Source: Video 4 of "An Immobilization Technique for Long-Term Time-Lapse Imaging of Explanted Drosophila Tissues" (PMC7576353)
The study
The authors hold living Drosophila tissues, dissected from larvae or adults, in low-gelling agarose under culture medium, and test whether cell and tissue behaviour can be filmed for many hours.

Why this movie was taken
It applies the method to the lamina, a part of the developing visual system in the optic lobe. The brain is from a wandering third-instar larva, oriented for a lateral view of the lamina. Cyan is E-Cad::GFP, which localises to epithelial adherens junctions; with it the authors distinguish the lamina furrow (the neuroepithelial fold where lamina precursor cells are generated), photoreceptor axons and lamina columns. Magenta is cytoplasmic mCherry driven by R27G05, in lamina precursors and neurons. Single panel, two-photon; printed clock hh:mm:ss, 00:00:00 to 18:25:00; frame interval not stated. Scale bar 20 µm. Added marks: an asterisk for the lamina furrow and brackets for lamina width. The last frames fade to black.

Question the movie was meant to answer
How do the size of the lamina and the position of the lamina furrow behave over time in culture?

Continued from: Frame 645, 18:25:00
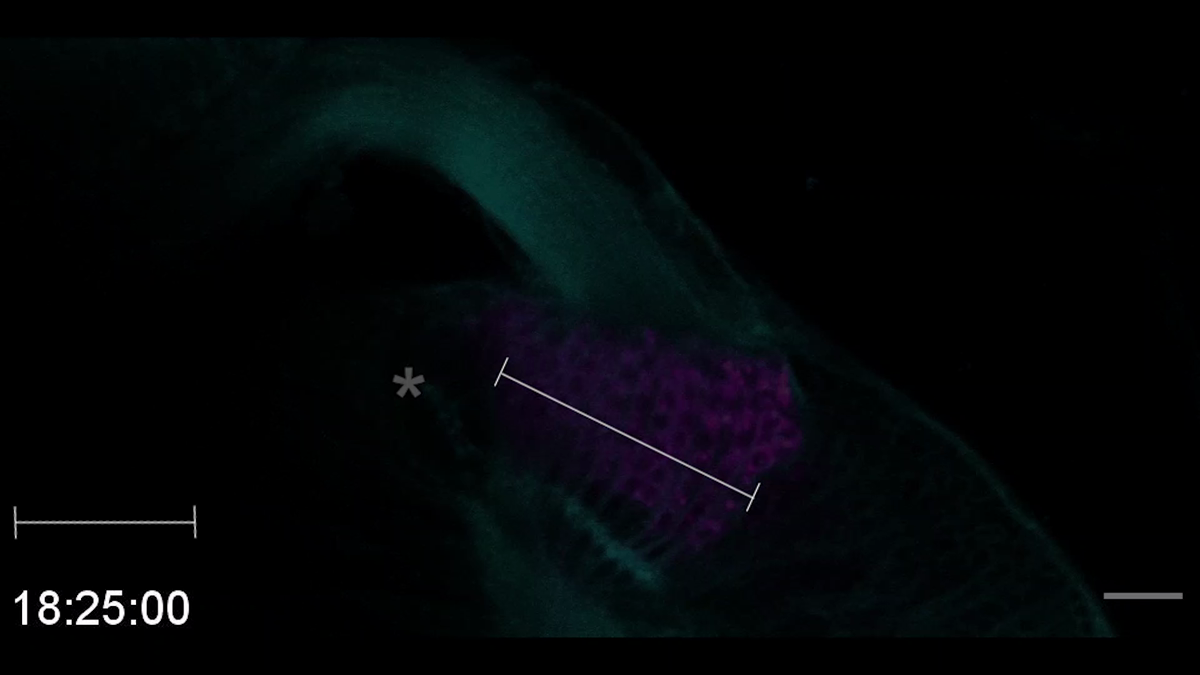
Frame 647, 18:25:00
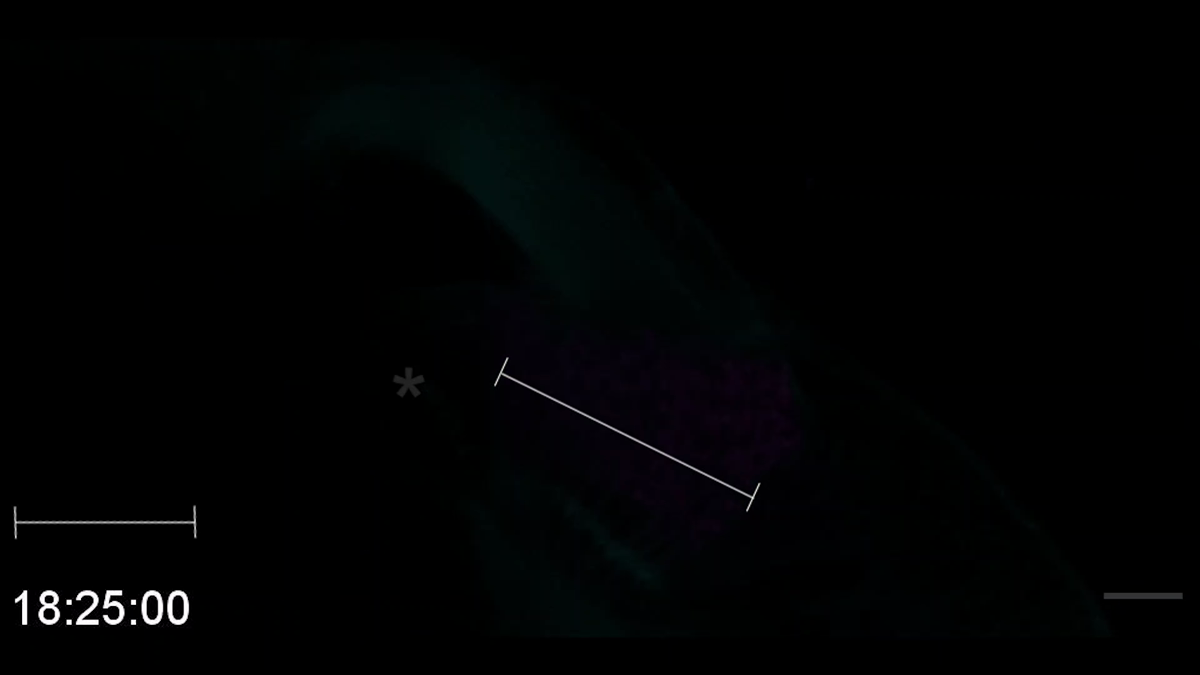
The lamina does not develop further. The clock holds at 18:25:00, every cell and fascicle that can still be made out keeps its place, and E-Cad::GFP and R27G05 mCherry sink together in the movie's fade. The furrow's own junction signal is now too dim to follow, but this is no sign that the fold has closed or been used up.

The last readable state still shows a lamina about 72 µm wide, up from about 46 µm, beside a nearly stationary furrow. One dependency remains open. If new columns were assembled, they needed new photoreceptor axons as well as precursors. These could have come from an eye disc still making ommatidia, since isolated discs kept adding ommatidial rows for about 16 hours of filming in other work (PMC5042436). The three or four extra fascicles are few enough, however, that axons already growing through the stalk at dissection might have supplied many of them. No disc was identified here, and tissue deformation may account for part of the gain.

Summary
The lamina grows by matching precursors from the furrow to photoreceptor axons arriving through the optic stalk. From other work, axon-derived Hedgehog drives the precursors' last divisions and column assembly (PMC9507128). At 00:00, E-Cad::GFP already marked ordered axon fascicles running through R27G05-labelled cells to a row of probable R1–R6 terminals. Until about 05:00, the tissue mostly shifted and tilted, with labelled width staying near 50 µm at mid-depth and about six fascicles reaching the terminals. Width then reached about 60 µm by 08:55, 69 µm by 13:00 and 75 µm by 17:05, slowing toward 18:25. Fascicles reaching the row rose to about eight or nine by 08:55 and nine or ten at the end, while their spacing widened only from about 5 to just under 6 µm. From about 09:00, the older edge moved outward while the furrow-side edge stayed nearly in place. Dim mCherry cells appeared beside the furrow after about 07:00, and the furrow's E-Cad became brighter and crisper after about 11:00. In the oldest columns mCherry dimmed over the first six hours and partly recovered after about 15:00. This pattern fits continued column addition from a nearly stationary source. Fascicles and cell outlines stayed ordered to the end. Divisions, individual arriving axons and signalling were not resolved.

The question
The lamina widens in culture while the furrow stays close to its starting position. The authors' bracket lengthens from about 46 µm at 00:00 to about 72 µm at 18:25. The furrow's faint E-Cad::GFP drifts by about 7 µm in the first five hours, then tilts but remains beside the asterisk, as the 04:50 and 18:25 frames show. The movie answers clearly for lamina width in this plane, but less firmly for the furrow, whose signal is weak for the first half. More fascicles at little-changed spacing support growth by column addition over stretching, at roughly one row every five hours, slower than in intact animals. Tilt, swelling or cell enlargement could still contribute. The surface of the neighbouring probable lobula plug moved outward with the lamina from about 05:00 to 13:00 but hardly afterwards. It shows one explant, with no volume or cell counts.

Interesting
First, the row of probable R1–R6 terminals turns from nearly level at 00:00 to a tilt of about 40° at 18:25, and the furrow line tilts the same way. Uneven column addition could rotate the lamina, perhaps anticipating its known pupal rotation, or the explant may simply have tilted. Much of the turn comes before about 07:00, when little had been added, which favours tilting at first. I have low confidence in a developmental cause. Volumetric imaging with lobula plug and medulla landmarks, with and without blocked division, would test it.

Second, R27G05 mCherry is strongest in the oldest columns at the start, evens out between about 05:00 and 14:00, and ends strongest there again. This could reflect driver activity or stable reporter rising with maturation, but the early loss suggests that plane changes or bleaching also shape it. I am fairly sure of the time course, less so of its cause. A short-lived reporter with Dachshund and Elav staining would separate these.

Third, compact mCherry bodies about 2 µm across sit in the oldest columns, a few already at 00:00 and several toward the terminals at 04:50. They could be dying surplus precursors, which normally die just above the most proximal cell row (PMC9507125), or cross-cut neurites; confidence is low. A live caspase reporter, or blocking death with p35, would distinguish them.

